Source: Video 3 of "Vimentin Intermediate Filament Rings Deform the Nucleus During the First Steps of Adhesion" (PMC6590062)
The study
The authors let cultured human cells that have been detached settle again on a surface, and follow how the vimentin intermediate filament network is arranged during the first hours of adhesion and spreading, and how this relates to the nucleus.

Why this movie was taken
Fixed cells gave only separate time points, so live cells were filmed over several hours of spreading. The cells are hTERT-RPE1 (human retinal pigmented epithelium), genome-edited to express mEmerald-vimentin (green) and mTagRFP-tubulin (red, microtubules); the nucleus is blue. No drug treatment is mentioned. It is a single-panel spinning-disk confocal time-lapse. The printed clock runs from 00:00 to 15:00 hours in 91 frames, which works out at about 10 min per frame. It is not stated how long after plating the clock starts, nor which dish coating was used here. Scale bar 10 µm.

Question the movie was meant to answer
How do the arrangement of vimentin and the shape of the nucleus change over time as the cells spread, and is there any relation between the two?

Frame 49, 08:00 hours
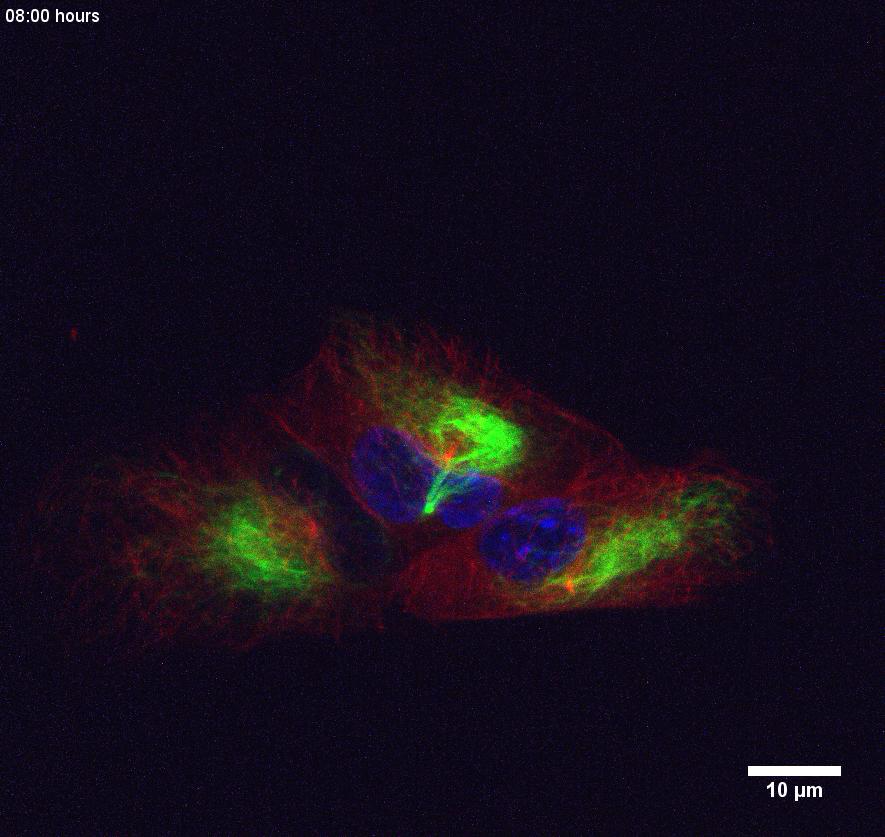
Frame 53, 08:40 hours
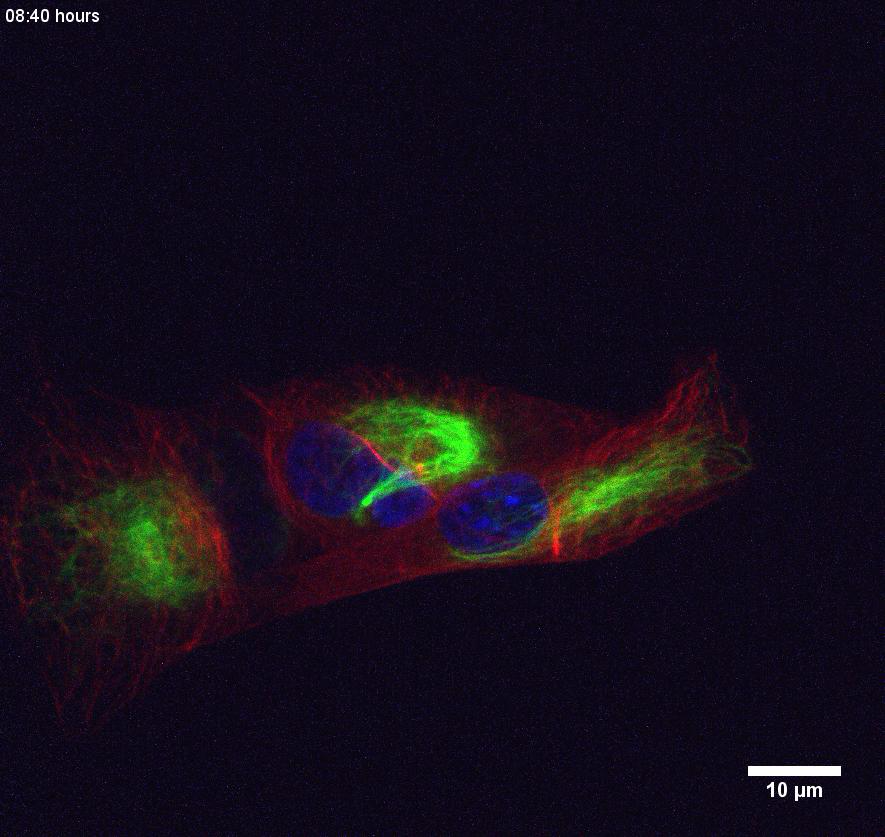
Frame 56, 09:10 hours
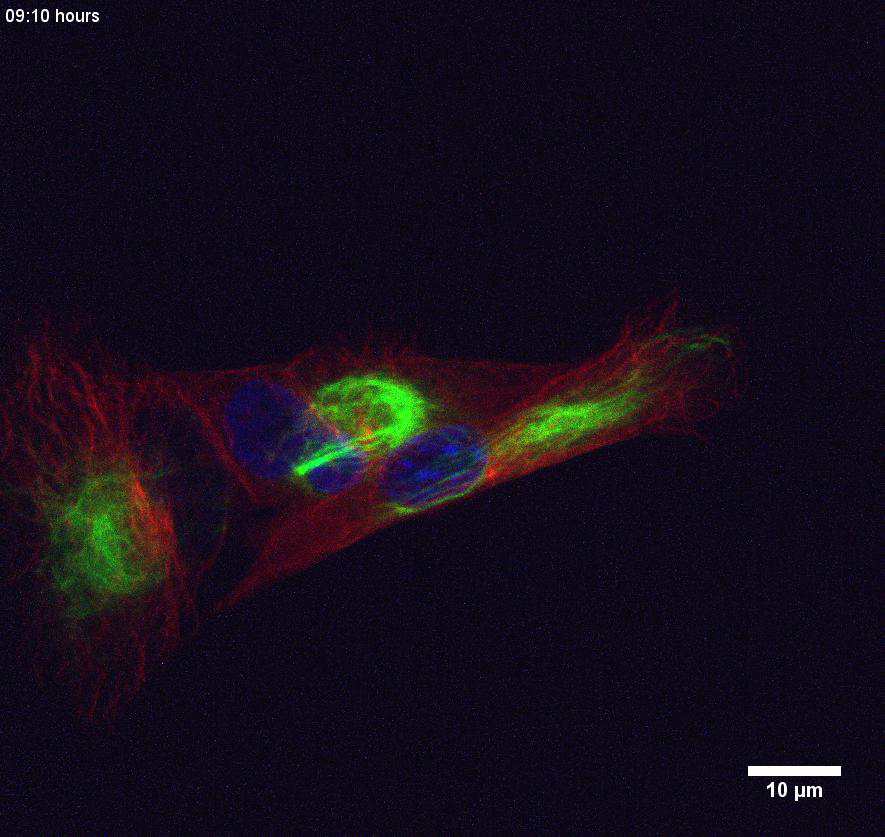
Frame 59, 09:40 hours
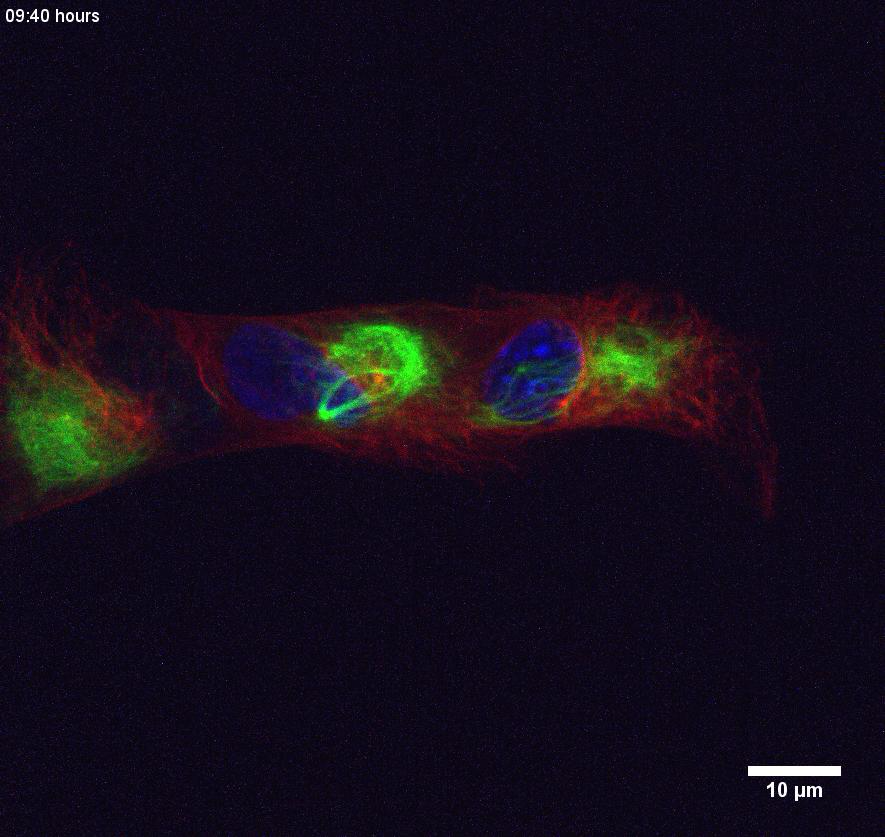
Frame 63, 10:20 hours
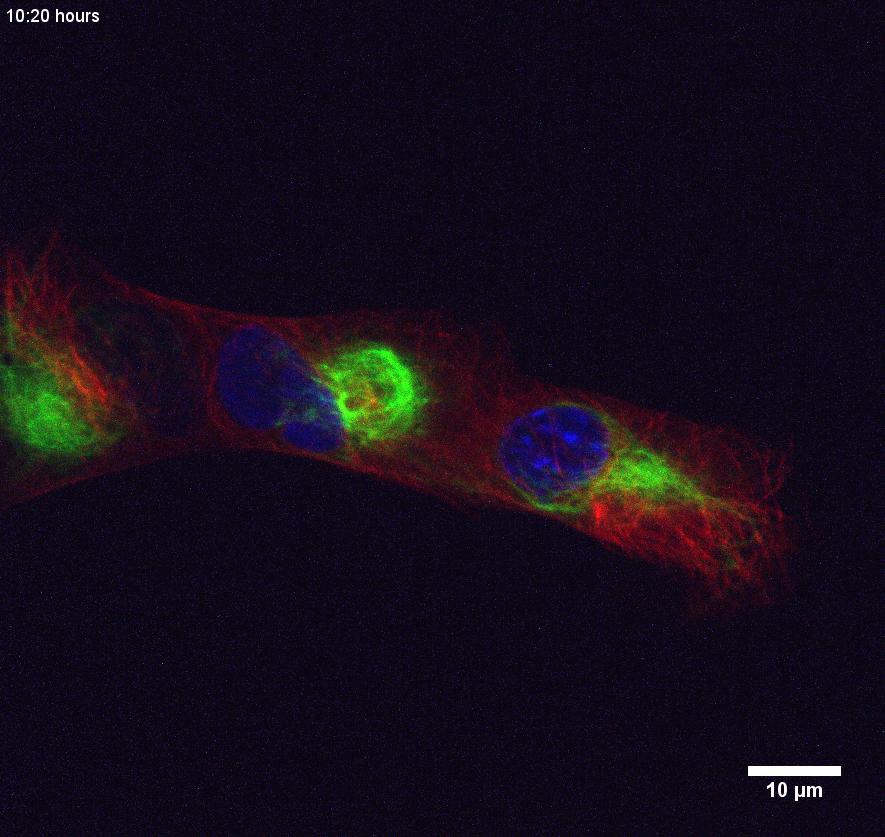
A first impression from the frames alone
A vimentin noose slides along a nucleus and slips off its end, and the nuclear fold opens as it leaves. Seen: the bundle's bright apex stays in the cleft for hours. It then opens into a V around the smaller lobe (09:10-09:40) and moves from about 7 µm from the nuclear end to the end itself by 10:00. The cleft falls from about 2.7 to 1 µm and the freed lobe widens from about 5.7 to 7.3 µm, while nuclear length stays near 17 µm. Inference: the bundle is a loop that bore load on the nucleus. Vimentin cages and vimentin at nuclear concavities are known from other work. A noose releasing its nucleus live looks less familiar and bears directly on the movie's question. Closure of the loop beneath the nucleus is not seen.

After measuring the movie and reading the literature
Vimentin ring slides off nucleus; notch mostly relaxes
In one cell, a band of vimentin lying in a notch of the nucleus slides to the nucleus's end, the notch moves with it for part of the way, and the nucleus then fills out; the source paper already reports this in this very cell.

What is untested comes first: nobody cut this bundle, removed vimentin or imaged this cell in depth, so whether the bundle carried load, and whether it closed beneath the nucleus, remain inferences. The sliding itself was seen once, in 1 of 3 cells followed.

As the cells settle, vimentin gathers into a bright knot beside the nucleus. In the middle cell a bundle from the knot lies in a deep notch from about frame 13 to frame 59. In frames 53-56 its tip is about 7 µm from the small-lobe end; it then moves to 6.6, 6.1, 5.2 and 3.5 µm and merges with the knot by frames 61-62. The notch stays within 0.6 µm of the tip in 7 of 7 frames (53-59). Its depth falls from 2.7 µm at frame 57 to 0.9 µm at frame 60, while length stays near 17 µm. The tip leaves its resting position at frame 57, one or two frames before the notch becomes shallower. A neighbouring nucleus keeps its outline.

Several measurements complicate this. The correlation of tip position with depth holds at one threshold and not at another, and neck width does not follow the tip. By frame 60 the deepest remaining notch is back at the old place. The small lobe was already about 7.1 µm wide before the slide and was briefly narrowed during a whole-cell shift, so its quoted widening is mainly rebound. A notch of about 1.4 µm returns at frames 62-63 with faint vimentin and fades only by about frame 70. The lasting changes are a neck of about 5.5 µm becoming about 8 µm and area rising from about 121 to 139 µm².

A ring under tension that slides off and releases the nucleus remains the best explanation, at about 75%; cell-wide shape change probably contributes. In Video 4 one nucleus becomes smooth after its rings disappear, but sliding is not resolved there, and Videos 1 and 2 are saturated. The left cell of this movie loses a similar bundle without a visible slide.

None of this is new. The movie's caption is 'Sliding of vimentin rings along the nucleus during time'. The text describes the ring reaching the nuclear edge and fusing with its knot, Figure 2A shows this cell and its recovery, and Supplementary Figure 3 shows it every 10 min, residual notch included. Other work found vimentin at nuclear concavities and restored shape by depleting it. Only a measured time course for one cell is added.

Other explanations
1. Cell or nuclear shape change frees the strand passively. For: the shift between frames 56 and 57 coincides with onset, and area keeps growing to 139 µm². Against: notch follows apex in 7 of 7 frames; apex leads depth. About 20-25% as main driver; likely contributes.
2. Rotation or tilt makes a fold look shallower. For: area dip at frame 57 and return of the notch at 62-63. Against: constant length and a stable neighbour. About 10%.
3. Open hook rather than closed ring (compatible with the main reading). Not testable here. About 20-25%.
4. Segmentation or bleed-through. Against: notch visible in blue alone, fall seen at thresholds 40 and 46. Under 5%.
5. Microtubules pinch. A tubulin line runs near the notch in frames 53-55; the paper finds tubulin not required. About 5%.

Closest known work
Nearest: PMC6590062, the source (opened): same event, same cell, same conclusion. Left as new: only a measured time course for one cell.
PMC11647624 (passages read): vimentin gathers at nuclear concavities in MDA-MB-231 cells and depletion restores nuclear shape; no live ring release in the passages read.
PMC7590159 (passages read): vimentin bundles aligned with nuclear grooves in 3T3 cells; cites the source; no sliding in the passages read.
PMC13322966 (passages read): anchored vimentin cage holds the nucleus deformed and it rounds if not anchored; related principle, different structure.
PMC13558057 (abstract only): nucleus escapes a keratin cage on stretching.
Kamei 1994, cited by the source for intermediate filament rings and nuclear invaginations: not opened.

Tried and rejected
Threshold 55: mask leaks from frame 57. Automatic apex after frame 60: follows residual strands. Solidity in Video 4: weak separation. Sliding in Videos 1 and 2: saturated. Left cell of the main movie: bundle lost without a visible slide, nucleus too dim to measure. Neck width against apex: no correlation. Tests that cannot be run here: cutting the bundle, vimentin-null cells, z-stacks.

